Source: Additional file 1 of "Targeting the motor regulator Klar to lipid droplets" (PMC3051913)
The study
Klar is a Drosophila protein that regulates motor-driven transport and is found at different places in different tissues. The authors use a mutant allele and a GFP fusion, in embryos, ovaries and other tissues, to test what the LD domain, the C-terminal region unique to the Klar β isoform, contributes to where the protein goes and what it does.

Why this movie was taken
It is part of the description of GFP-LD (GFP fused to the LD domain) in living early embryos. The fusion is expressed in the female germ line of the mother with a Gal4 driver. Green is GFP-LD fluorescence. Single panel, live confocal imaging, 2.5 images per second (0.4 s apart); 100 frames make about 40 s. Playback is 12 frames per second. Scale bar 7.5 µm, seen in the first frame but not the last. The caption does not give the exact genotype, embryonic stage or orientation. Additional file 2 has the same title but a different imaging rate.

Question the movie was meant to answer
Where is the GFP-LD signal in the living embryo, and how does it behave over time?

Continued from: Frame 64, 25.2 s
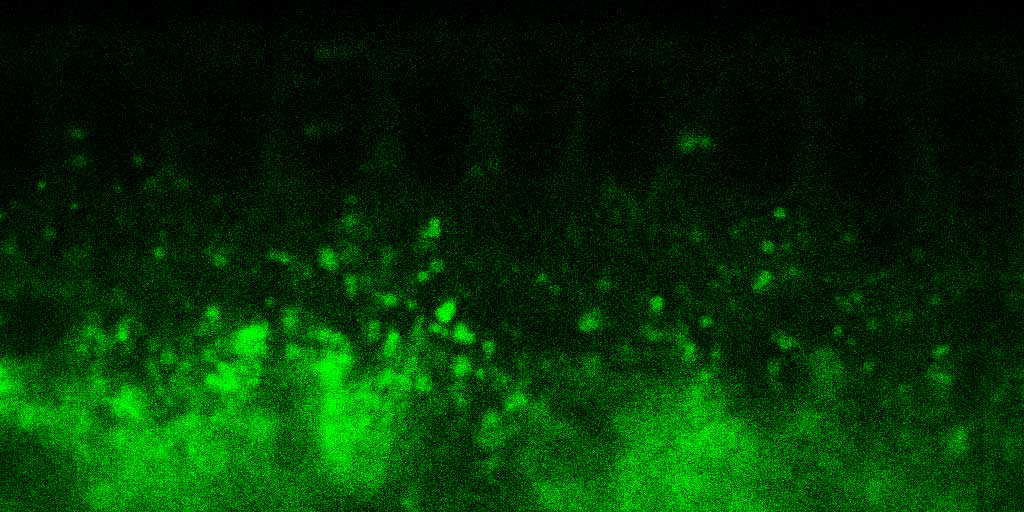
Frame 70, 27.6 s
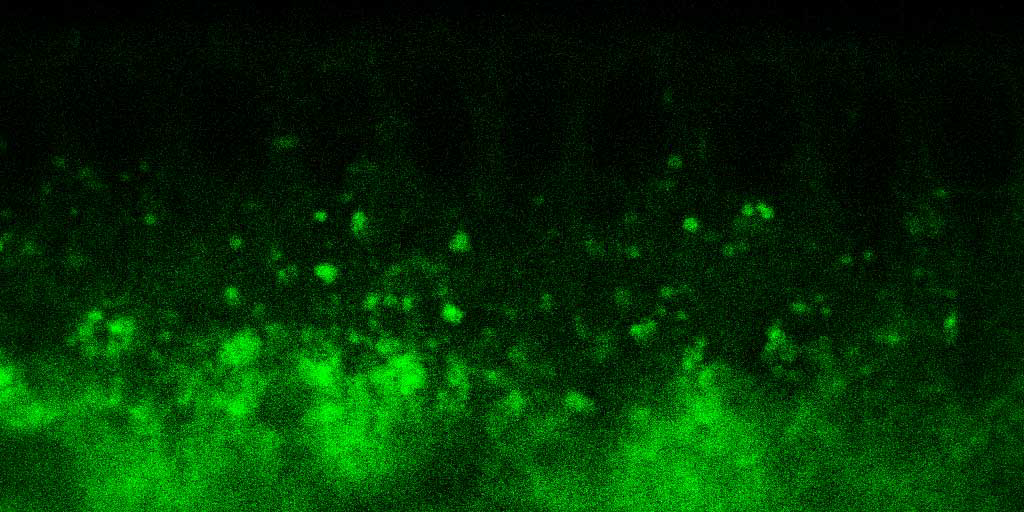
Cargo waiting within the nuclear layer is released inward, while deeper cargo makes one of the fastest outward runs. The elongated GFP-LD spot that had rested between nuclei resolves into two by 25.6 s, so it was probably a pair. One member descends about 5 µm by 27.6 s, fast at first and then slowing, while the other goes only 2–3 µm. Different rates from nearly the same start favour separate kinesin-1-driven runs over flow.

Elsewhere, a bright particle climbs about 4 µm between 26.0 and 27.2 s, over 3 µm/s, and turns diffuse near the nuclei as if leaving focus. A second one below it rises only about 2 µm. Dynein probably contributes, though such speed and two climbs in one column leave room for local flow. Another bright particle travels 3–4 µm inward by 26.8 s, while a neighbour rests from 26.0 s.

The clump that had risen beside the central mass elongates at 26.8 s, leaving a smaller piece slightly deeper. Spots condense at a mass's edge after 26.0 s and others ring a dark, unlabelled body; gathering or focus change could explain both.

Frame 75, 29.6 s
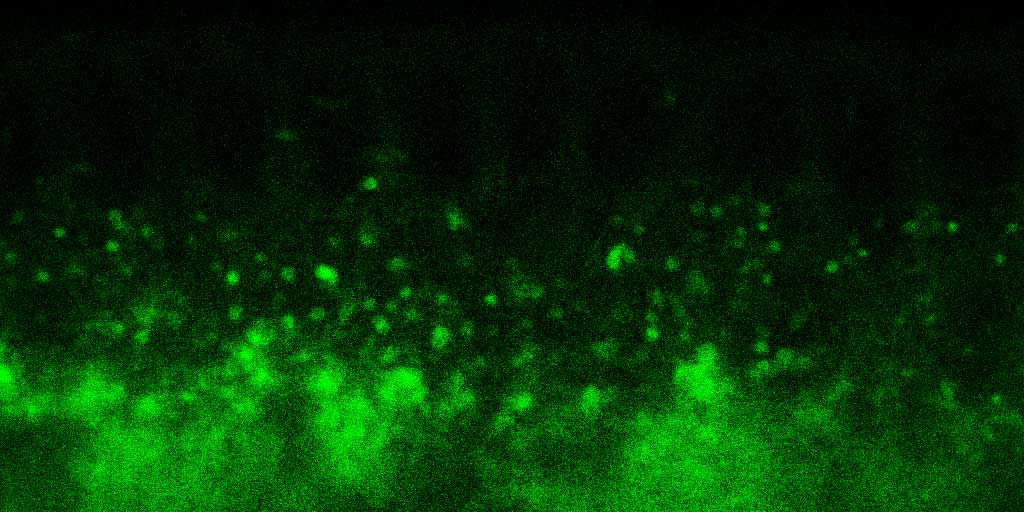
Cargoes below the nuclei move both ways at once, and runs in either direction end in stops. The elongated GFP-LD spot near the nuclei seems to resolve into two at 28.0 s. One part climbs 2–3 µm to the nuclear base by 28.8 s, then holds, as a dynein-driven run ending in a pause would. Elsewhere, a bright particle descends steadily, nearly 3 µm by 29.2 s, probably by kinesin-1, then halts. Another goes about 1.5 µm inward by 28.4 s and stays put, while a bright neighbour rests throughout, arguing against shared flow.

Above the yolk, the GFP-LD ring around a dark body collapses by 28.0 s and disperses, passing through a brief streak at 29.2 s. A compact clump beside it loosens into stacked pieces, whereas the clump at the central mass's edge opens into a small ring around 28.4 s, then looks compact again. Loosely packed droplets rearranging, or crossing the optical section, could explain all three.

A large spot that rises about 1 µm after 28.8 s also brightens, so it is probably entering focus. The population shows no clear net shift.

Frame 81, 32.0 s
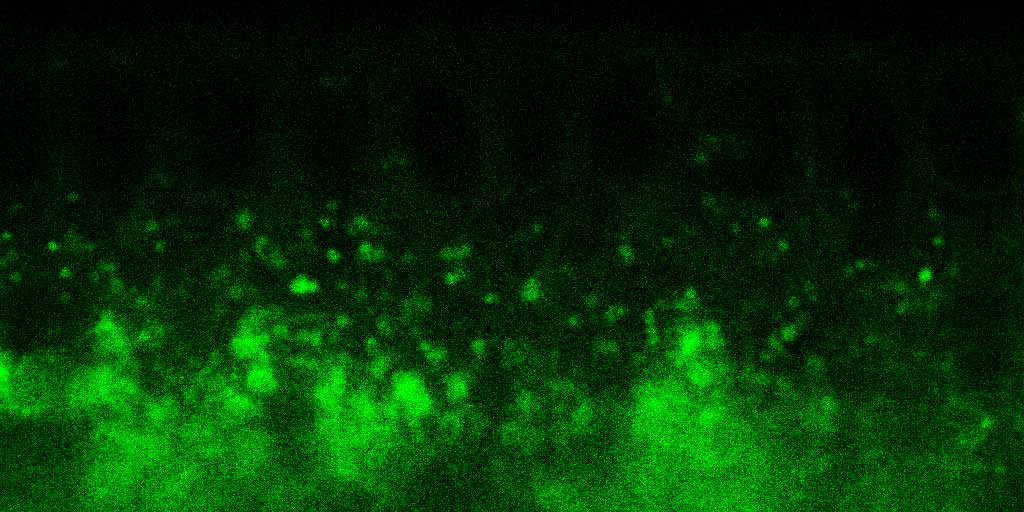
Cargo held in the nuclear layer is again released inward, this time in a sustained run. A faint GFP-LD particle that starts between nuclei descends about 5 µm in 2.4 s, advancing in nearly every image, slanting sideways and brightening below the nuclei. Kinesin-1 probably drives it. The large bright particle deeper in stays level until about 30.8 s, then drifts 1–2 µm, partly sideways, so no common flow carries both.

Above the yolk, one clump stays compact until 31.2 s, then spreads outward, and by 32.0 s a piece stands 2–3 µm nearer the surface while the rest dims. Dynein could be pulling several droplets out together, though repacking or focus could contribute. The neighbouring clump stretches into a column, then resolves into stacked pieces, again favouring loose packing.

The large spot that had risen by 29.6 s now reverses and descends about 3 µm, staying bright to 31.2 s and dimming afterwards. Outward travel has given way to inward travel on what looks like one cargo, as alternating dynein and kinesin-1 would produce; it may also be leaving the optical section as it fades.

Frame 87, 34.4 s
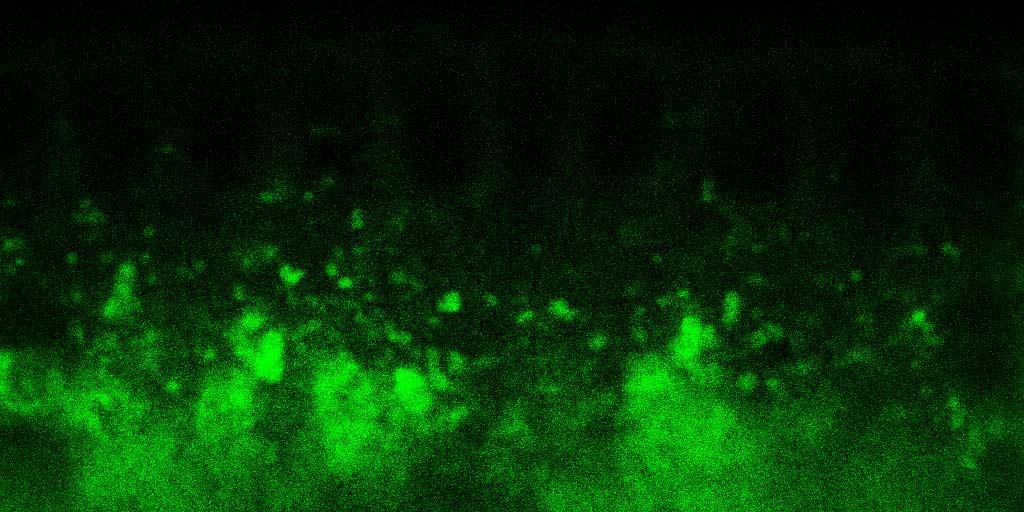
A cohesive cluster is now carried outward, extending the release that began by 32.0 s. The GFP-LD clump above the yolk compacts by 32.4 s, barely moves until 32.8 s, then rises steadily by 2–3 µm, leaving the deep mass. It is compact at 34.0 s but drawn out along its path at 34.4 s. Dynein pulling several loosely linked droplets would explain this. The neighbouring column resolves into a bright, elongated lower piece and a dimmer upper one, yet shifts only about 1–1.5 µm, so a shared flow is unlikely.

Single cargoes nearby move inward. A bright particle midway to the yolk descends nearly 2 µm, slowly, while another of similar depth stays within about 1 µm. Between nuclei, a faint particle appears to drop about 2 µm by 33.2 s, then rests at the nuclear base for over a second, so inward runs, probably by kinesin-1, can also pause there. Another climbs about 2 µm toward the nuclei after 33.6 s. The population shows no clear net shift.

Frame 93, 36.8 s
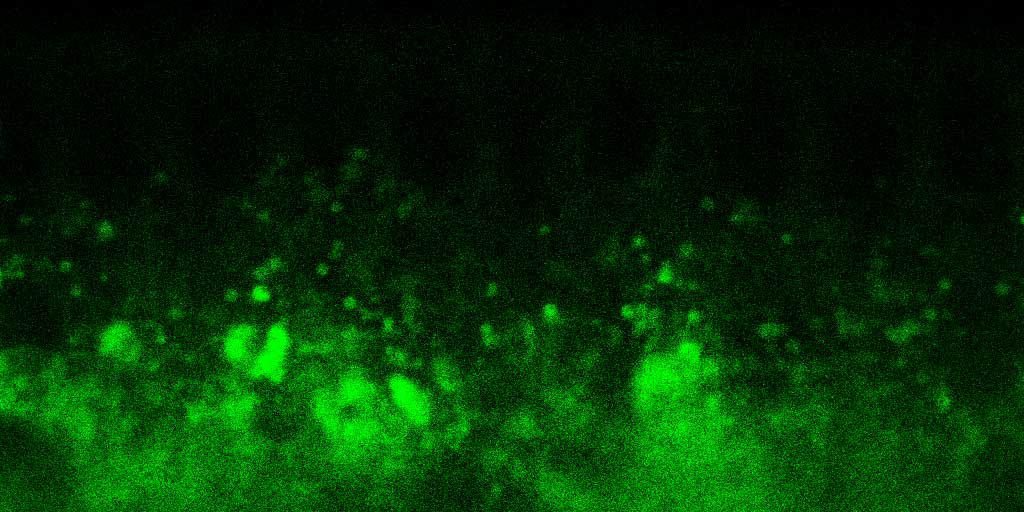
Outward travel by the cluster does not last: its cargo goes back toward the yolk. The drawn-out GFP-LD clump loosens at 34.8 s, sinks about 2 µm by 35.2 s, then slows and is compact again about 3 µm deeper by 36.8 s. Dynein may have given way to kinesin-1 or let go, though droplets could instead have dispersed while another group came into focus. The neighbouring pieces stay within about 1.5 µm and settle side by side across a narrow gap, neither fusing nor sharing that movement.

The particle that had paused at the nuclear base resumes inward travel, descending about 3 µm between 34.8 and 36.4 s before stopping again, so the pause was reversible. Nearer the yolk, a bright spot resolves into two around 36.0 s: one member descends about 2 µm and stops by 36.4 s, while its dimmer partner stays behind, so touching cargoes can part. The slowly descending particle continues inward about 2 µm by 36.0 s, while another bright particle at similar depth rests throughout. Cargo-specific kinesin-1 activity explains this contrast better than flow.

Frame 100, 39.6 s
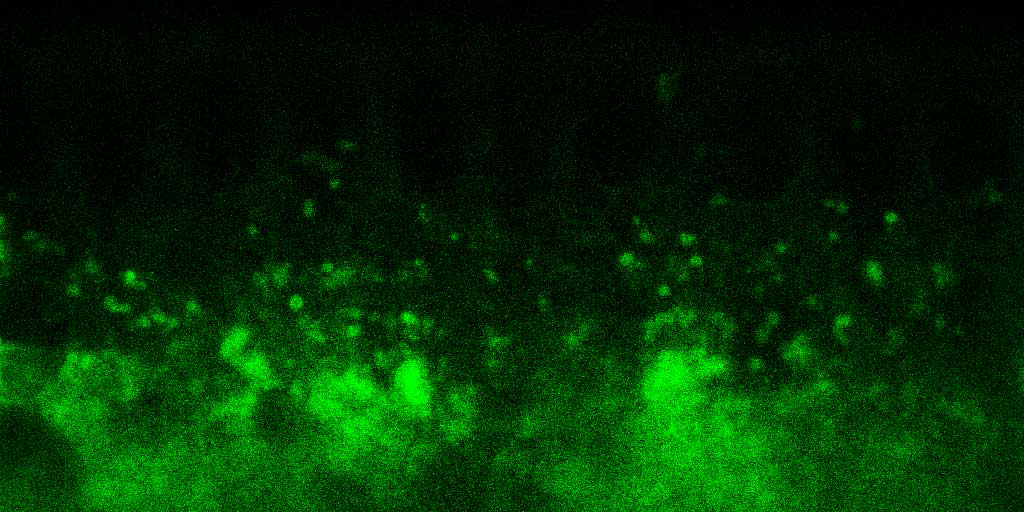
Transport stays bidirectional to the end, and one GFP-LD particle now travels well up into the nuclear layer. Between two nuclei, it climbs about 4 µm from 38.4 s, over 3 µm/s; it may be a bright particle that stood at the nuclear base at 38.0 s, which would make the run about 6 µm. Dynein probably drives it, although this speed leaves room for local flow. Below the nuclei, another particle climbs over 2 µm after 38.4 s, while a third descends steadily by about 4 µm by 39.2 s, probably by kinesin-1.

The cluster that had returned inward shrinks from 37.6 s and is diffuse by 38.8 s, by dispersal or loss of focus. The neighbouring pieces slip into a diagonal pair, touching without clear fusion.

Pooled over 40 s, inward steps of about 0.5 µm or more just below the nuclei outnumber outward ones almost two to one, a bias too small to see in a few images. Detectable particles there become sparser, though GFP bleaching contributes. This fits the net inward phase known in early cycle 14 (PMC2582182). GFP-LD stays on moving, clustering particles, which supports but does not prove that the LD domain alone binds droplets.

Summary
Motors carry cargo in both directions between the nuclei and yolk of this embryo, probably in cycle 14. GFP-LD marks particles about 0.5–1 µm across, probably lipid droplets, most of them basal to the nuclei at 0.0 s and still at 39.6 s. From other work, dynein moves droplets toward the surface and kinesin-1 moves them inward; neither is labelled here. Particles run, pause and rest independently: one climbs about 3 µm between nuclei by 5.6 s, another descends about 7 µm by 8.4 s, and a third rests, then drifts inward by 20.0 s. Near neighbours often stay still or move the opposite way, which argues against a shared flow, though one deep mass slides sideways by 14.4 s.

Above the yolk, clusters loosen, regroup and form brief rings around dark bodies. One rises by 17.6 s and stalls by 20.0 s; another climbs by 34.4 s, then apparently returns by 36.8 s.

Traffic is not balanced. Just below the nuclei, inward steps of about 0.5 µm or more outnumber outward ones almost two to one over the movie, with a mean drift of about 0.2 µm/s inward. Detectable particles within about 4 µm of the nuclear bases fall by more than half while those near the yolk hardly change, but the haze also fades by half, so bleaching makes the size of any depletion uncertain. A net inward bias fits the early cycle 14 phase described elsewhere (PMC2582182); slow inward drift of cytoplasm could contribute.

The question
The movie answers this partly. It clearly shows GFP-LD in discrete spots beneath the nuclei and in bright masses near the yolk, over a weak haze and excluded from the nuclei (0.0, 11.2 and 39.6 s). The behaviour is clear too: spots move individually in both directions with pauses, and the signal stays concentrated during travel (5.6, 8.4, 27.6 and 32.0 s). That fits the LD domain staying bound to motor-driven droplets. Droplet identity remains inferred without a lipid dye, and yolk autofluorescence may contribute to the masses, which fade much less than the haze. Without a control lacking GFP-LD, the movie cannot show whether the domain alters transport.

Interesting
1. Some runs exceed 2 µm/s, fast for droplet runs reported elsewhere: about 2.6 µm/s inward (8.4 s) and over 3 µm/s outward (27.2 and 39.6 s). They could reflect local flow, another carrier or mistaken identity between images. Confidence is moderate for the inward run, which advances in every image, and lower for the others. Faster imaging with a lipid dye and an independent flow tracer, plus motor inhibition, would test this.

2. Clusters sometimes rise cohesively (17.6, 34.4 s) but often loosen into separate spots (22.4 s), and spots briefly ring dark bodies (8.4, 27.6 s). Droplets may be held loosely together or against unlabelled inclusions. Elsewhere, droplets coat glycogen granules when the droplet protein Jabba is missing but not in wild type (PMC10449164), so the dark bodies are worth identifying. Rearrangement is moderately certain, but adhesion is a guess because focus changes could mimic it. Rapid volumetric imaging with lipid, glycogen and yolk markers would help, as would comparing clusters in embryos without GFP-LD, since overexpression might cause them.

3. Touching particles can part, with one moving and its partner staying behind (36.8 s) or both descending at different rates (27.6 s). Motor activity may therefore be set on each droplet rather than by local cytoplasm. Confidence is moderate. Tracking many pairs in three dimensions, in wild type and *Klar* mutants, would test whether their motions are independent.

